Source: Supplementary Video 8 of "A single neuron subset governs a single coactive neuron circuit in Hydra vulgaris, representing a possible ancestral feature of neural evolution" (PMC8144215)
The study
The authors make transgenic Hydra vulgaris (strain AEP) with the calcium indicator GCaMP6s in neurons that express the neuropeptide gene Hym-176A or one of its paralogs (B, C, D), and film living animals to ask what each molecularly defined neuron subset does.

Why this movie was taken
It is part of the basic description of each subset, here the Hym-176C::GCaMP line, which labels neurons of the peduncle (foot region). It is the full length of Movie 3 at higher magnification. The animal carries a bud. It is untreated and held between two glass slides with a 0.1 mm spacer under a fluorescence dissection microscope. Single greyscale panel; GCaMP gets brighter when calcium rises. Recorded at 30 ms per frame, played at real-time speed. No clock or scale bar is visible in the first and last frames; many frames in the file are repeats.

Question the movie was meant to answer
When and where does calcium change in these neurons, how does the timing compare between neurons, and how does it relate, if at all, to changes in the animal's length?

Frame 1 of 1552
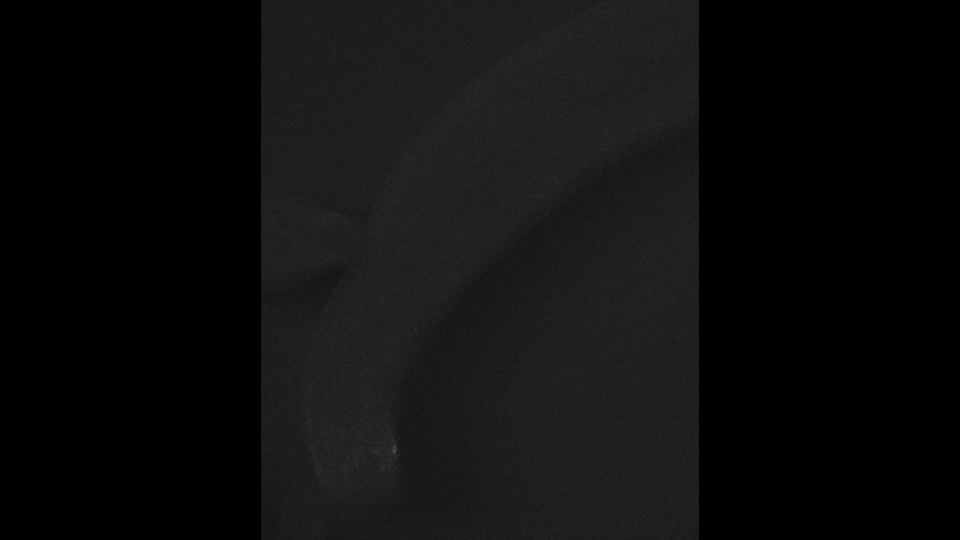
The Hym-176C::GCaMP neurons belong to the nerve net of the peduncle, the narrow stalk between the budding zone and the adhesive basal disc. A Hydra body is a tube of two epithelial layers that are themselves muscle: ectodermal cells carry lengthwise fibres that shorten the animal, and endodermal cells carry circular fibres that narrow and lengthen it. Neurons thread between these cells. In earlier imaging work, separate non-overlapping networks fired synchronously, one of them with contraction bursts, and Hym-176 peptide applied to Hydra contracts the ectoderm, particularly in the lower body. GCaMP6s brightens as calcium rises with firing, so the recording can show whether these neurons fire together or in sequence, and whether firing goes with shortening.

At the start, the peduncle neurons appear mostly quiet. Only faint specks, with one brighter spot at the stalk's edge, mark labelled cells near the foot, while the column above and the bud attached to its side show almost no neuronal signal, as expected for a foot-restricted promoter. The column is long, smooth and gently curved, so the animal is probably relaxed and extended. The brighter spot could be a cell with higher resting calcium, more indicator or overlapping cells; one frame cannot separate these.

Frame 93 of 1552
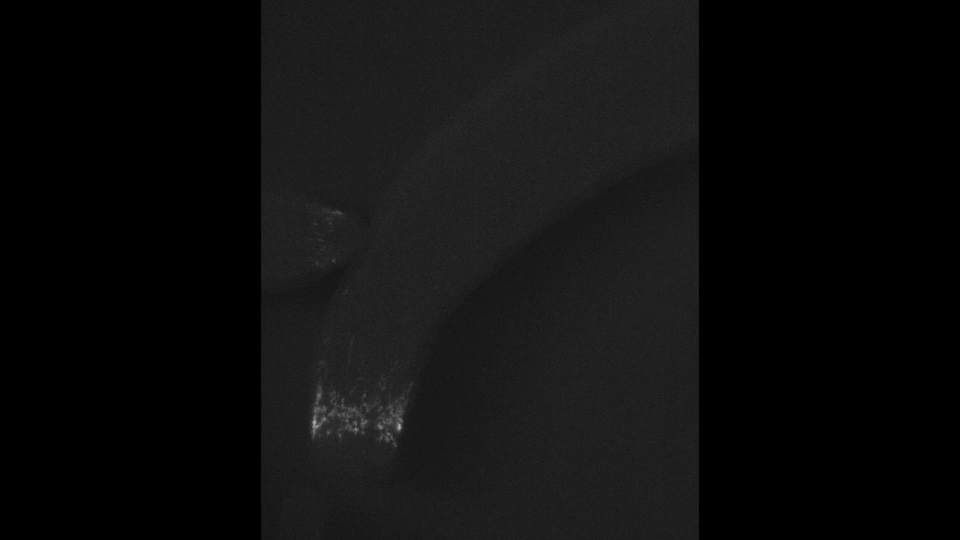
The bud and its parent each fire their Hym-176C neurons, but not together. The bud's neurons light up first, in a patch near its attachment, its basal end where its own peduncle forms, while the parent's stay dim. The parent's fire about 1.3 seconds later, as the bud's signal declines. This suggests two separately driven circuits, although a delayed link is possible from one event each. The bud's earlier darkness therefore reflected low calcium, not absent labelled cells.

In the parent, neurons around the peduncle go from dim to bright between neighbouring sampled frames, as a whole ring, with fainter lengthwise processes reaching up the column. No spread is resolved, so firing looks near-synchronous, probably through fast coupling. The spot bright at rest stays bright within the ring.

Until then the foot was still creeping away from the bud, so the animal was slowly lengthening, and the bud's firing did not change that. As the ring lights, the foot reverses within the same sampled step, is drawn toward the bud and keeps moving afterward. This fits shortening by ectodermal muscle, but bending may contribute, and the frames cannot show that the neurons cause it.

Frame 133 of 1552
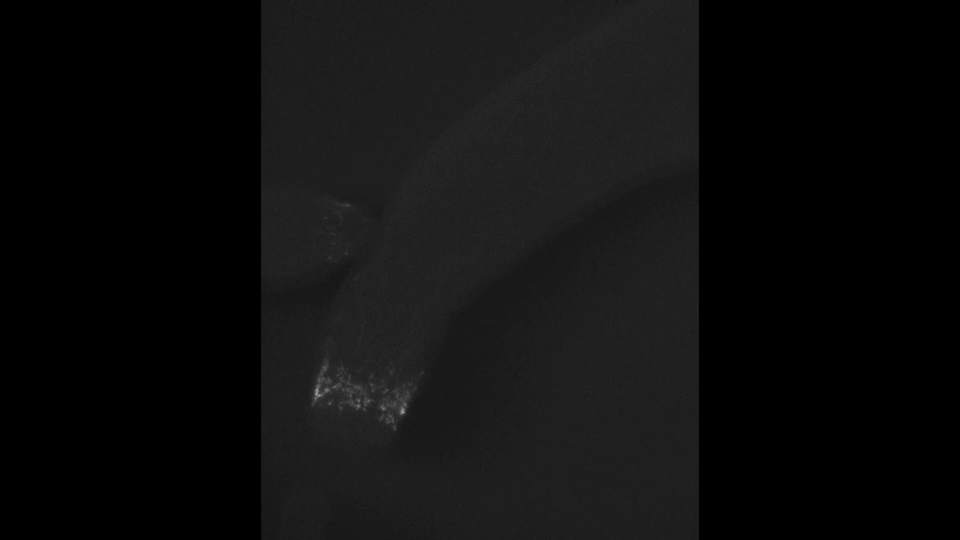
The peduncle is still shortening while calcium in its Hym-176C neurons falls. The ring dims gradually around its whole circumference, with no second rise, and the faint lengthwise processes above it fade too. This looks like recovery from one shared firing event, although GCaMP6s decays slowly, so spiking may have ended well before the glow does.

The labelled ring moves closer to the bud's base, fastest at first and then more slowly, and the peduncle seems to widen slightly. That strengthens the case for shortening by ectodermal muscle. The bud-facing side rises more than the opposite side, tilting the ring, so bending also contributes. Movement outlasting the calcium peak is what slow epithelial muscle would probably do after a brief neural command, but one event cannot show cause.

The bud's neurons continue to dim and do not fire again with the parent's, although the bud is carried along as the column shifts, so moving the tissue alone does not light them.

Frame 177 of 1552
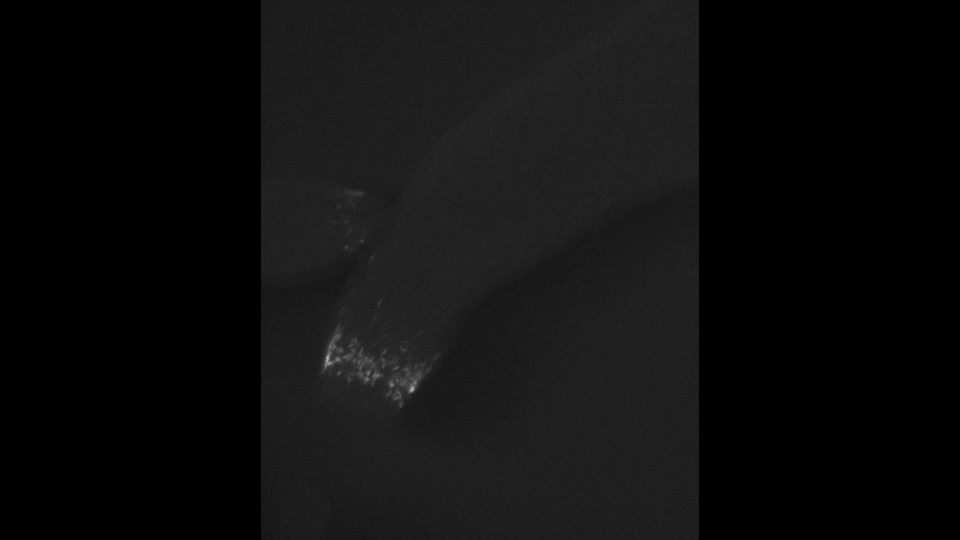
The parent's Hym-176C neurons fire again, before calcium from the first event has returned to its starting level. For most of the interval the ring dims slowly while the foot keeps creeping headward, at about a quarter of the speed it reached after the first firing, so the first contraction has slowed but has not stopped. Then, at the very end, neurons all around the peduncle brighten together and the lengthwise processes above them reappear. Recruitment of the same cells, again with no resolved spread, supports a coupled network firing in repeated pulses.

As the ring lights, the foot speeds up sharply toward the bud's base and the peduncle shortens further. Two pairings of firing with faster shortening strengthen the link, probably through ectodermal muscle. The bud and column shift headward too, so the pull may extend beyond the peduncle.

The bud's neurons go on fading until the parent's ring is already bright, and are only starting to brighten as the interval closes, 0.1 to 0.2 seconds behind it. In the first event the bud led by more than a second, so the order is not fixed. The closeness this time could mean weak coupling or a shared drive, or could be coincidence between two separate rhythms.

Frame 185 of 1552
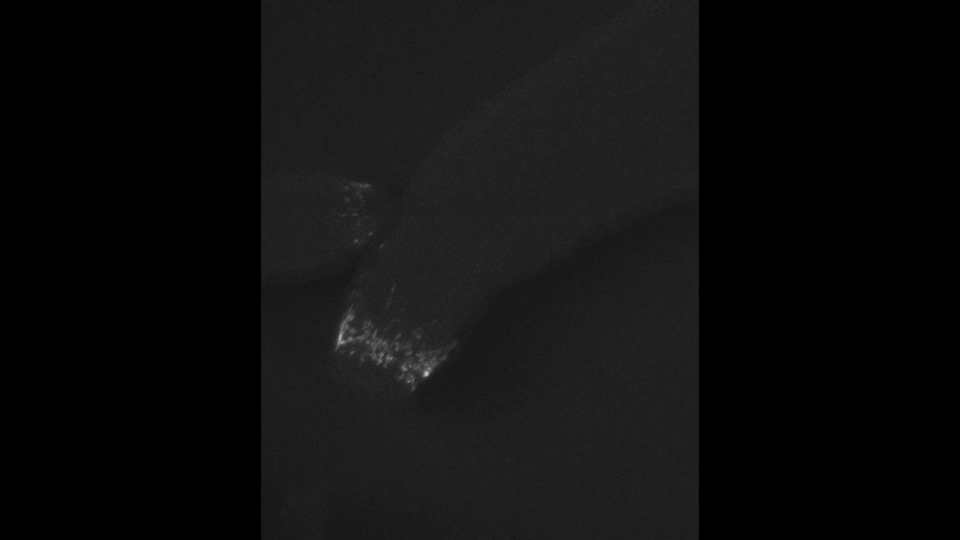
The bud's own Hym-176C neurons now fire, just behind the parent's second event. Across the bud's basal patch the cells brighten together, from a faded state to about the level of their first event, while the parent's ring, already lit, gains only a little more. The bud's circuit is therefore recruited as a whole here too. Firing about 0.2 seconds after the parent, it could be following, or two separate rhythms may have fallen close together.

The peduncle shortens at its fastest so far. No moving front appears in the ring, and the faint lengthwise processes above it persist, so this is mostly the mechanical follow-through of the parent's second firing; further spikes hidden within the slow GCaMP6s signal remain possible.

The shortening is spread along the stalk. The ring travels farthest headward, a labelled process above it moves less, and a cell near the bud's base moves least, so tissue between these points is being compressed. Movement of the whole animal would not do this, and it fits ectodermal muscle pulling lengthwise. The bud and its base are also carried along, and the far side of the column bulges outward a little, so shortening probably involves the body column too.

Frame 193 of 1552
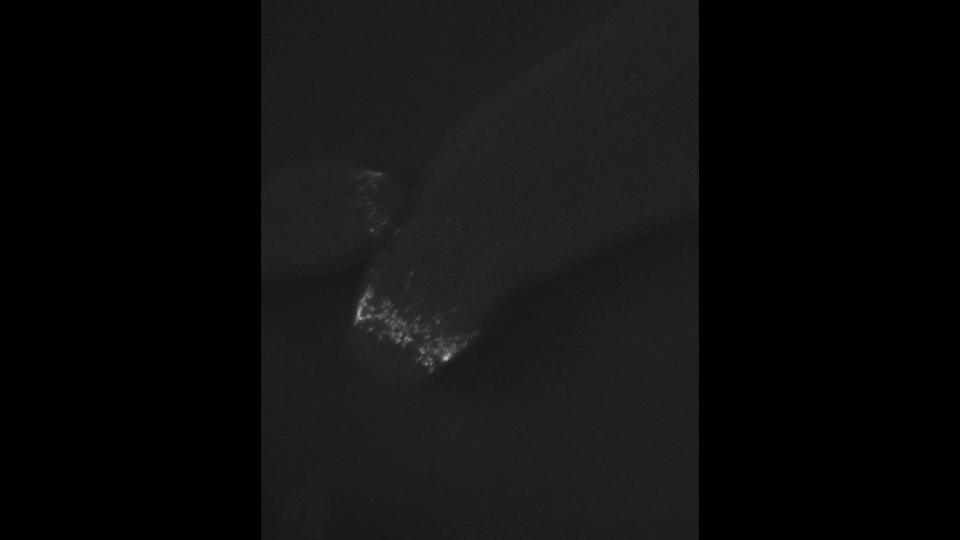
The shortening now appears to lie mainly in the body column above the bud, with only limited further compression of the peduncle. The bud's neurons, the cell near its base and the Hym-176C ring all travel headward by similar amounts, as if the lower animal were being drawn up as a unit. The column's far side also bulges out further, as expected if ectodermal muscle shortens a fluid-filled tube.

Within the peduncle, the bud-facing side still closes on the bud's base, while the opposite side keeps nearly the same distance from it. The ring therefore tilts more, so bending is now a larger part of the local change.

Calcium stays high around the ring, with no clear new rise or travelling front, and the bud's neurons hold the glow of their own recent firing. Movement thus continues without another resolved firing event. In other work, Hym-176C neurons are one part of a contraction-burst circuit that runs along the whole ectoderm [PMC11452936], so the column is probably driven by members of that circuit which this foot-restricted reporter does not show.

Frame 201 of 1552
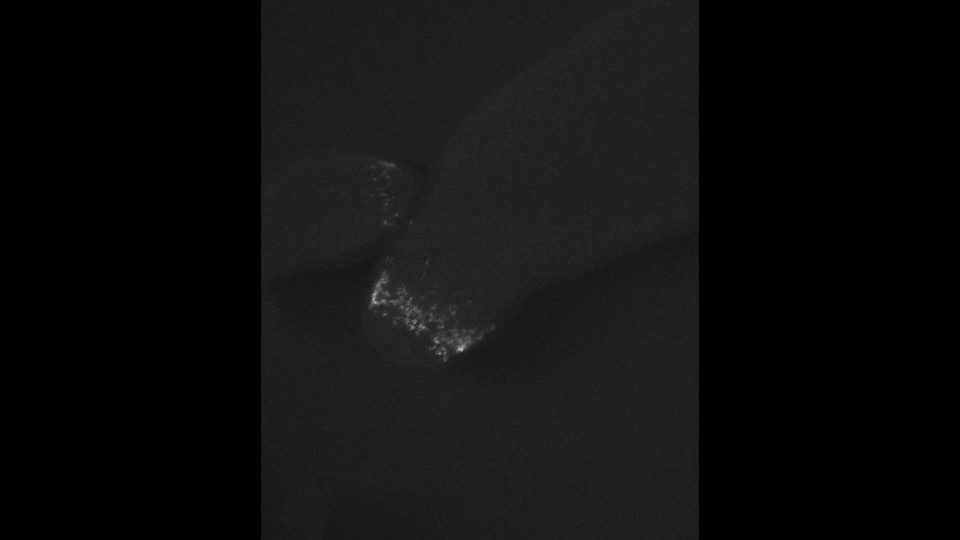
The body column keeps shortening and drawing the lower animal headward as a unit while calcium in the Hym-176C neurons sits near the top of the second event. The bud's neurons, the cell near its base and most of the peduncle ring travel by similar amounts, with no new jump and more slowly than just after the firing. The column's far side bulges further while its opposite edge hardly moves, so the tube is widening as it shortens. That fits ectodermal muscle squeezing a nearly constant volume of fluid, exaggerated by the slides.

The peduncle itself adds little: its bud-facing side still creeps toward the bud's base, but its opposite side does not, so the bend deepens slightly.

The ring holds its brightness all the way round, at most just starting to ebb, and the bud's neurons stay lit, with no new rise in either. The pull is therefore already weakening while calcium is still high. GCaMP6s outlasts the spikes that light it, so this probably reflects a short command and a slower muscle response, though a separate, unlabelled drive could also set the pace.

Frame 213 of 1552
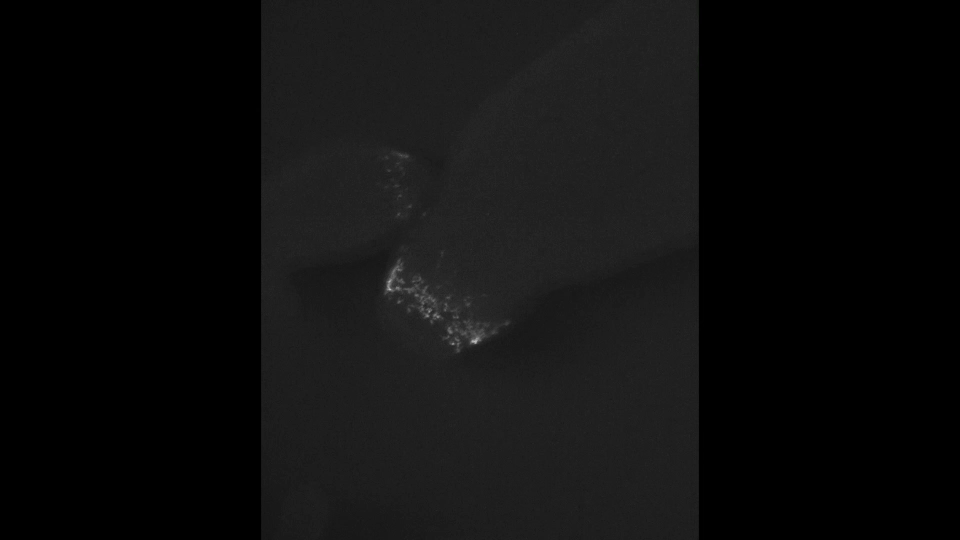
The body column is still shortening and drawing the lower animal headward, without a new firing event in the Hym-176C neurons. The bud's neurons, the cell near its base, the lengthwise process and most of the peduncle ring shift headward by nearly the same amount, so they are mostly passive cargo. The pull continues through the interval with no jump, perhaps slowing slightly. The column's far side moves outward again while the opposite edge changes little, which supports widening as ectodermal muscle shortens the fluid-filled tube.

Within the peduncle, only the bud-facing side still closes slightly on the bud's base; the opposite side keeps its distance, so the bend deepens a little.

Calcium in the ring continues to ebb slowly and evenly, and the lengthwise process becomes harder to see. The bud's neurons stay weakly lit, with no rise of their own. The second event is therefore still decaying while movement carries on, consistent with either slow muscle mechanics or continued drive from neurons or epithelium this reporter does not label.

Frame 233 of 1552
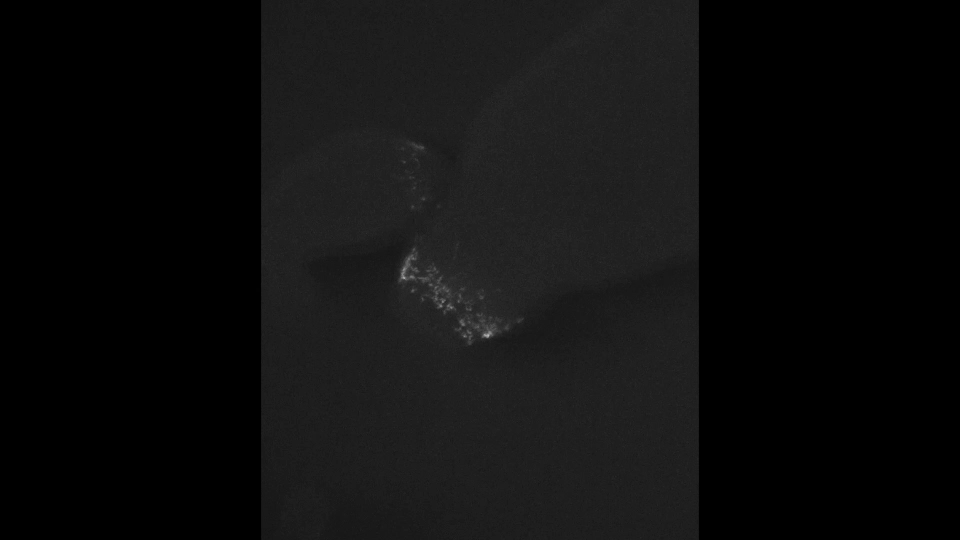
The pull on the lower animal is running down while calcium in the Hym-176C neurons keeps falling. The bud's neurons, the cell near its base, the lengthwise process and the ring still travel headward by broadly similar amounts, but their speed roughly halves over the interval, to about a fifth of its peak just after the second firing. The slowing suspected earlier is now clear. The column's side away from the bud still moves outward, as expected if ectodermal muscle is compressing the fluid-filled tube.

Within the peduncle, the bud-facing side has almost stopped closing on the bud's base, while the opposite side is left slightly farther behind, so little of the remaining shortening is in the stalk.

The ring dims evenly, with no firing event or moving front, and the bud's neurons fade too. Shortening thus outlasts the calcium peak but decays along with it, as expected if each firing gives ectodermal muscle a push that wears off over a second or two. Unlabelled neurons or epithelium could supply that push as well.

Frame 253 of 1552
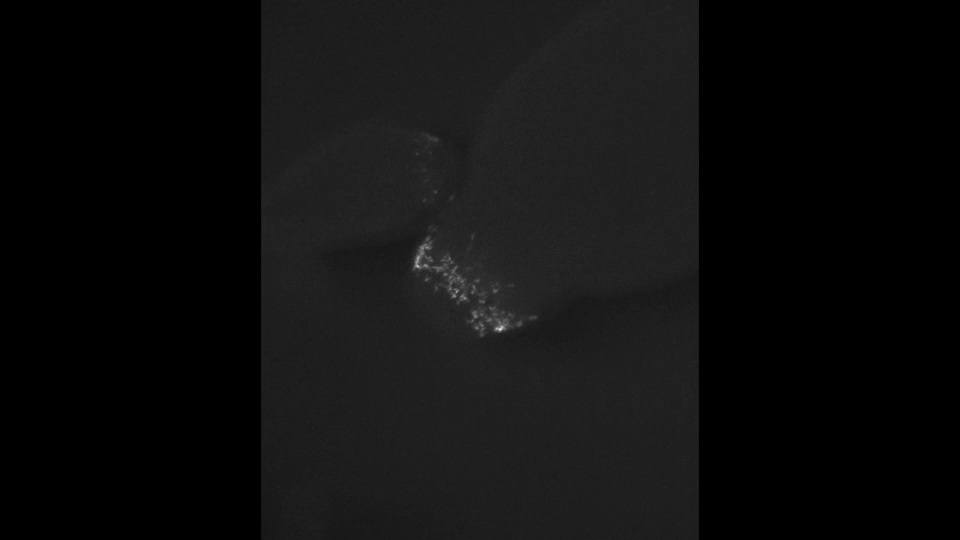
The parent's Hym-176C neurons fire a third time, again before calcium from the previous event has returned to its starting level. The ring first keeps fading, then brightens all the way round in one sampled step late in the interval and goes on to exceed its earlier brightness. The lengthwise process and scattered cells above the ring reappear in that step, with no travelling front, so the same network is probably being recruited as a coupled unit, its pulses building on residual calcium. The wait since the previous firing, a little over 2 seconds, is shorter than the 3 seconds before that one.

The cell near the bud's base brightens with the ring, suggesting it belongs to the parent's circuit. The bud's own neurons show no clear rise, so any coupling across the budding zone is not reliable.

Headward movement of the ring and bud is slow before this firing and about twice as fast after it, a third pairing with shortening. Most of the movement is still shared, so the body column probably supplies much of the pull; within the peduncle, only the bud-facing side closes further. A common drive to these neurons and the column remains possible.

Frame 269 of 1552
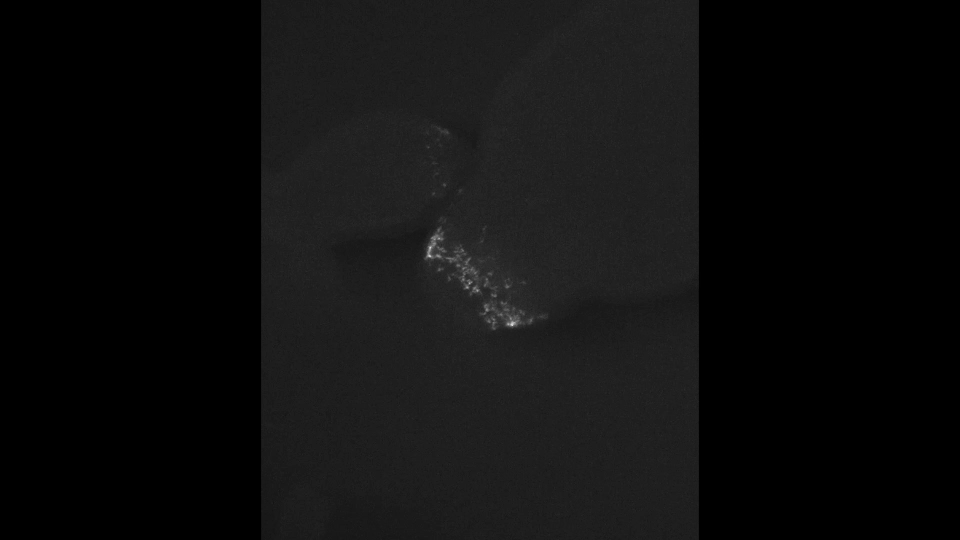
The pull that followed the third firing event is decelerating as calcium in the parent's Hym-176C neurons begins to fall. The lower animal is carried headward fastest just after that event, then progressively more slowly. This third response therefore has a clear fast-then-slow course like the first, which fits a brief muscle activation followed by slow mechanical relaxation, though repeated frames make exact speeds uncertain.

The peduncle itself hardly shortens. Its ring, the lengthwise process and the bud's neurons move by similar amounts, and the bud-facing side of the ring now holds its distance from the bud's base, so the bend has nearly stopped deepening. The body column is probably doing most of the pulling.

The ring dims slightly and evenly, the process above it fades, and no travelling front or fourth firing appears. The bud's neurons stay weakly lit without a rise, so they again give no sign of following the parent's network.

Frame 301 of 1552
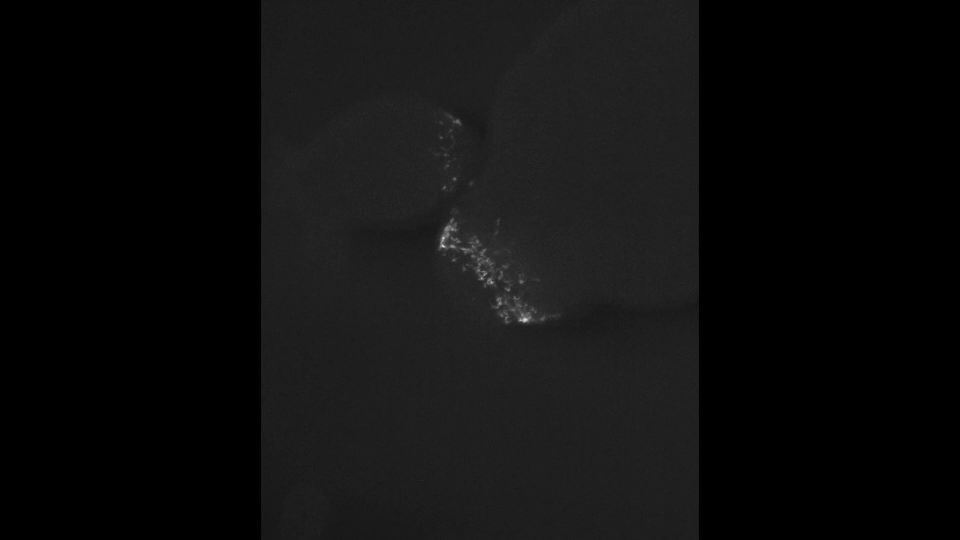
The bud and then the parent fire their Hym-176C neurons again, about 0.4 seconds apart. The bud goes first: its cells are faint early in the interval, then the scattered cells across its base brighten together and stay lit, with no resolved spread. The parent's ring is still dimming at that point. At the very end the ring brightens again all the way round, its fourth firing, and the lengthwise process above it becomes clearer.

The bud has now fired once well ahead of its parent, once just behind it, not at all with the parent's third event, and once just ahead. Its circuit is internally synchronised but keeps its own time, so a fixed relay in either direction is unlikely; a loose mutual influence is still possible.

The parent's firings are also coming closer together, the latest gap being about 1.5 seconds against 3 for the first, so the network is speeding up as calcium builds.

The body column draws the lower animal headward ever more slowly through the bud's firing, which adds no pull on the parent. Only as the parent's own ring lights does the movement begin to pick up slightly. The bud-facing side of the peduncle again closes a little on the bud's base while the opposite side lags.

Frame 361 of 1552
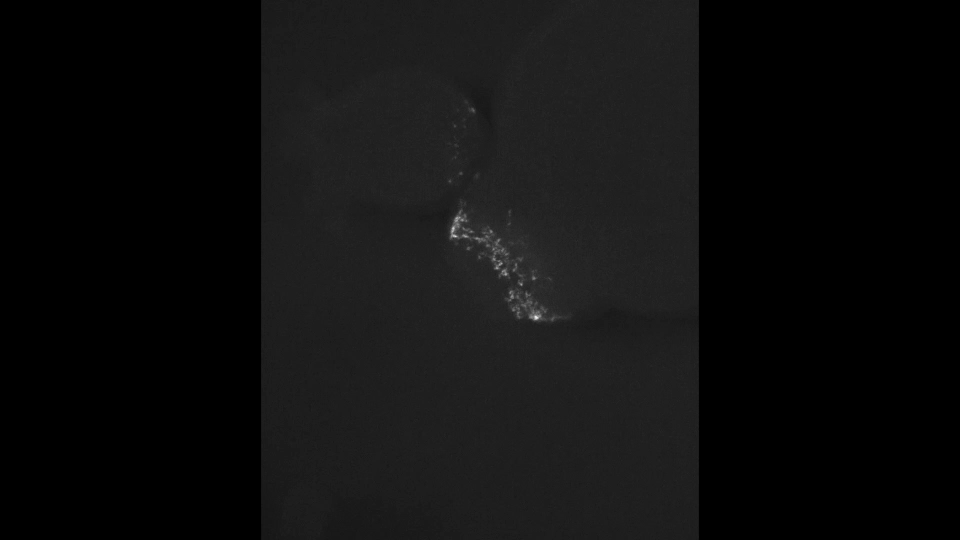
The parent's Hym-176C network is firing in a train. Calcium around the ring first climbs to the highest level so far as the fourth event completes, falls by about a quarter, and then jumps back all the way round at the end of the interval, a fifth firing about 1.7 seconds after the fourth. Each new pulse starts from a high residual level, so the ring never returns to its dim starting state.

The lower animal is still being drawn headward, but slowly. The movement quickens slightly after the fourth firing, runs down, and begins to quicken again with the fifth. Each firing thus still adds to the shortening, only much less than the first two did, probably because the tube is already near its shortest.

Within the peduncle, the bud-facing side closes on the bud's base while the opposite side is drawn across more than headward. The ring therefore tilts and spreads a little, so ectodermal muscle is probably pulling unevenly around the stalk, although the attached bud or the slides could also steer it.

The bud's neurons gradually fade after their own firing and do not join the parent's fifth. Meanwhile the bud's outline rounds and bulges outward, as expected if the bud is contracting too, though being turned by the parent could produce a similar change.

